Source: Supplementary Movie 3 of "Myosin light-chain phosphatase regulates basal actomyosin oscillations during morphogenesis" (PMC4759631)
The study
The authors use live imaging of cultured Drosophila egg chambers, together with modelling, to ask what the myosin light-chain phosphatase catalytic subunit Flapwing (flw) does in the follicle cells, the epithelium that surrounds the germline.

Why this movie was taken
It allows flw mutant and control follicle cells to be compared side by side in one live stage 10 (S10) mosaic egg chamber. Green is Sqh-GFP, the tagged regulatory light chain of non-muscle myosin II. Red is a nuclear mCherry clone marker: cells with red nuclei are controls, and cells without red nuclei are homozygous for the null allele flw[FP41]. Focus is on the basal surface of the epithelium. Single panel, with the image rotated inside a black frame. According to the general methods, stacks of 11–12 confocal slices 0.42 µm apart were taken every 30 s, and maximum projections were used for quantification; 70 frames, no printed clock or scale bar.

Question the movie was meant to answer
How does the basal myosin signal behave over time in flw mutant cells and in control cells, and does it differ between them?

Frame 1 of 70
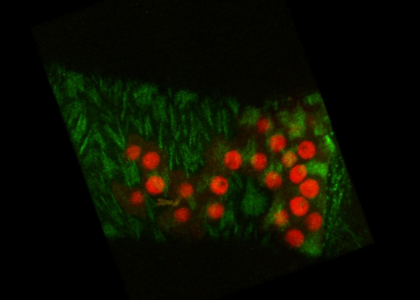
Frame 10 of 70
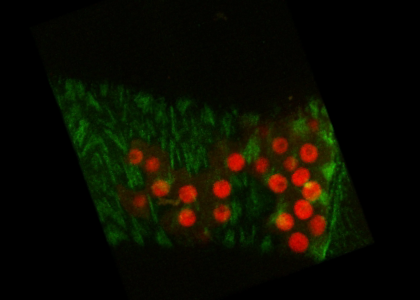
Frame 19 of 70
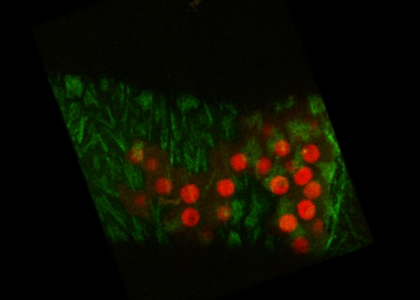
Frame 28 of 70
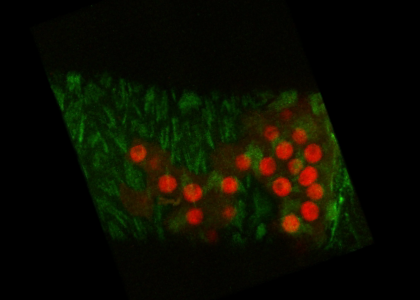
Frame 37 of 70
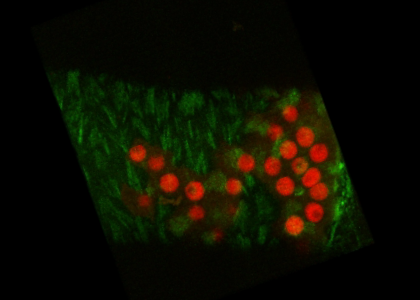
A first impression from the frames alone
Cells with the same null genotype behave differently: the small group cycles, the large clone mostly holds its myosin. Seen: in the small group the rounded cell fades by frame 10, reloads by 15–16 and fades by 22. Its neighbour fills near 11–13 and later thins and reloads, and the tip cell concentrates signal near 39, 53 and 65. Most large-clone cells keep streaks throughout. Established: flw encodes the catalytic subunit, so strong loss of dephosphorylation is expected. Inference: pulsing may be rescued by the mechanics of control neighbours, depend on nurse-cell-end position, or reflect phosphatase that outlasts the gene in recently made clones. If neighbour mechanics is responsible, pulsing is partly a collective property of the tissue.

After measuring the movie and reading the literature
Few mutant cells pulse; the big clone holds
In one fly egg chamber, three to five cells marked as lacking a myosin phosphatase pulsed their myosin about as strongly as normal cells while nearly all of a large patch of the same genotype stayed steady, but normal cells also pulse strongly mainly in that region, so the cause cannot be told.

The test that would decide the cause cannot be run here. While the small mutant group is in view, the large clone offers only one or two cell-sized areas at a similar position, and no second S10 mosaic movie exists among the paper's files.

Follicle cells normally load and unload basal myosin every few minutes. The paper reports that flw-null cells hold more myosin and vary less, about 20% against 65%, and stochastically. The contrast noted by the first reader is real. In frames 1-30, 3 of 4 cell-sized areas in the small group pulse strongly, against 0 of 25 in the large clone and 15 of 26 in controls. The rounded cell goes from 56 to 36, back to 58 and down to 36 at frames 1-5, 10, 16 and 22; a fixed box without registration agrees. The gap holds in absolute units. It is still three to five cells with mainly one strong cycle, which weakens after about frame 22. The group runs off the lower limb, so "small" and "surrounded" are not established. The large clone is not always steady: 6 of 44 areas are strong in frames 45-70.

Region is the leading explanation, not a demonstrated one. Controls pulse strongly in 12 of 17 areas at x>=210 but 1 of 5 at x<180, and at x 100-140 controls and mutants are alike. The small group sits in the strong zone. Against this, the few matched large-clone areas stay mostly quiet: 0 of 1-2 early and 2 of 8 late, against 12 of 16 controls late.

Leftover phosphatase in a later-made clone would fit the control-like myosin level and amplitude, but nothing here measures Flw. Chance also remains; the source's simulated mutant gives occasional large bursts.

Mechanical rescue by neighbours did poorly in the tests available. Large-clone amplitude does not rise with nearby control tissue, a mutant cell in a pocket between controls is among the steadiest (0.08), and S6 border mutants show no boost. A mutant finger between controls is mixed, 0.27 and 0.11.

The source pools mutant cells and models one autonomous cell. I found no split by clone or position there or in related work. What remains new is one example of heterogeneity among cells marked as null, confounded with position. Many S10 mosaics, matched for position and stained for Flw and phospho-Sqh, would decide it.

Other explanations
1. Phosphatase outlasting the gene in a later-made clone, about 25%. For: the group resembles controls in myosin level (26 v 28; large clone 35) and amplitude; stem-cell-driver flp plus an hsflp chromosome could make clones at different times (inference); fits the late x 235-260 mismatch. Against/untested: no Flw or phospho-Sqh stain; clone size and age unknown because the group runs off the limb.
2. Chance among stochastic mutant cells, about 20%. For: 3-5 cells, one strong cycle, amplitude halves; the source reports stochastic pulses and its simulated mutant has large bursts. Against: 0 of 25 large-clone areas strong in frames 1-30.
3. Rescue by control neighbours (the reader's idea), about 10%. Against: large-clone amplitude is flat with local control share (0.165, 0.150, 0.152, 0.150, 0.149) and not higher near controls; a mutant cell in a pocket between controls is 0.08; no border boost at S6. For: one cell in a mutant finger between controls reaches 0.27 late, but its neighbour only 0.11. Contacts were not manipulated.
4. Artefact (limb, focus, movement, false clone), about 5%. Against: unregistered box agrees; red cytoplasm is mutant-like (6.8 v 7.9; control 40). Focus is not controlled.

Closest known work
Nearest: PMC4759631 (source, opened), the same movie; mutant fluctuation is known but pooled. What is left as new is only the contrast inside one mosaic: 3 of 4 small-group areas strong against 0 of 25 in the large clone.
PMC5865161 (opened, passages): intrinsic ROCK/myosin-phosphatase oscillator in the same cells, with mosaic MBS RNAi; no clone-size comparison in what I read. PMC5399299 (opened, passages): mosaic Rho1, ROCK and adhesion changes alter basal oscillation; no neighbour rescue in what I read. PMC7174421 (opened, passages): filopodia link neighbouring follicle cells and myosin phase waves are named for future work; no flw clones. PMC11001887 (opened, passages): region-dependent basal pulses at S10B-12, wild type and later. PMC7895924 (abstract only): non-autonomous mosaic effect in mouse. PMC3863415 (abstract only): damage can create false clones in this epithelium.

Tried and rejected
Saturation, splicing and bleaching, registration error and a brighter denominator do not explain the contrast. Border effect inside the large clone: none. Border effect at S6: none, though the same measure does see mutants above controls. The patch-level p of 1e-14 was dropped because patches overlap. Late traces of lower small-group ROIs were dropped because they leave the tissue. "The large clone is static" was narrowed: 6 of 44 areas are strong in frames 45-70, and hand-picked cells range 0.07-0.36. My earlier use of the finger (0.39 over 93 px) as support for position was dropped: its two cell traces are 0.27 and 0.11. Searches found no report of clone-size dependence.

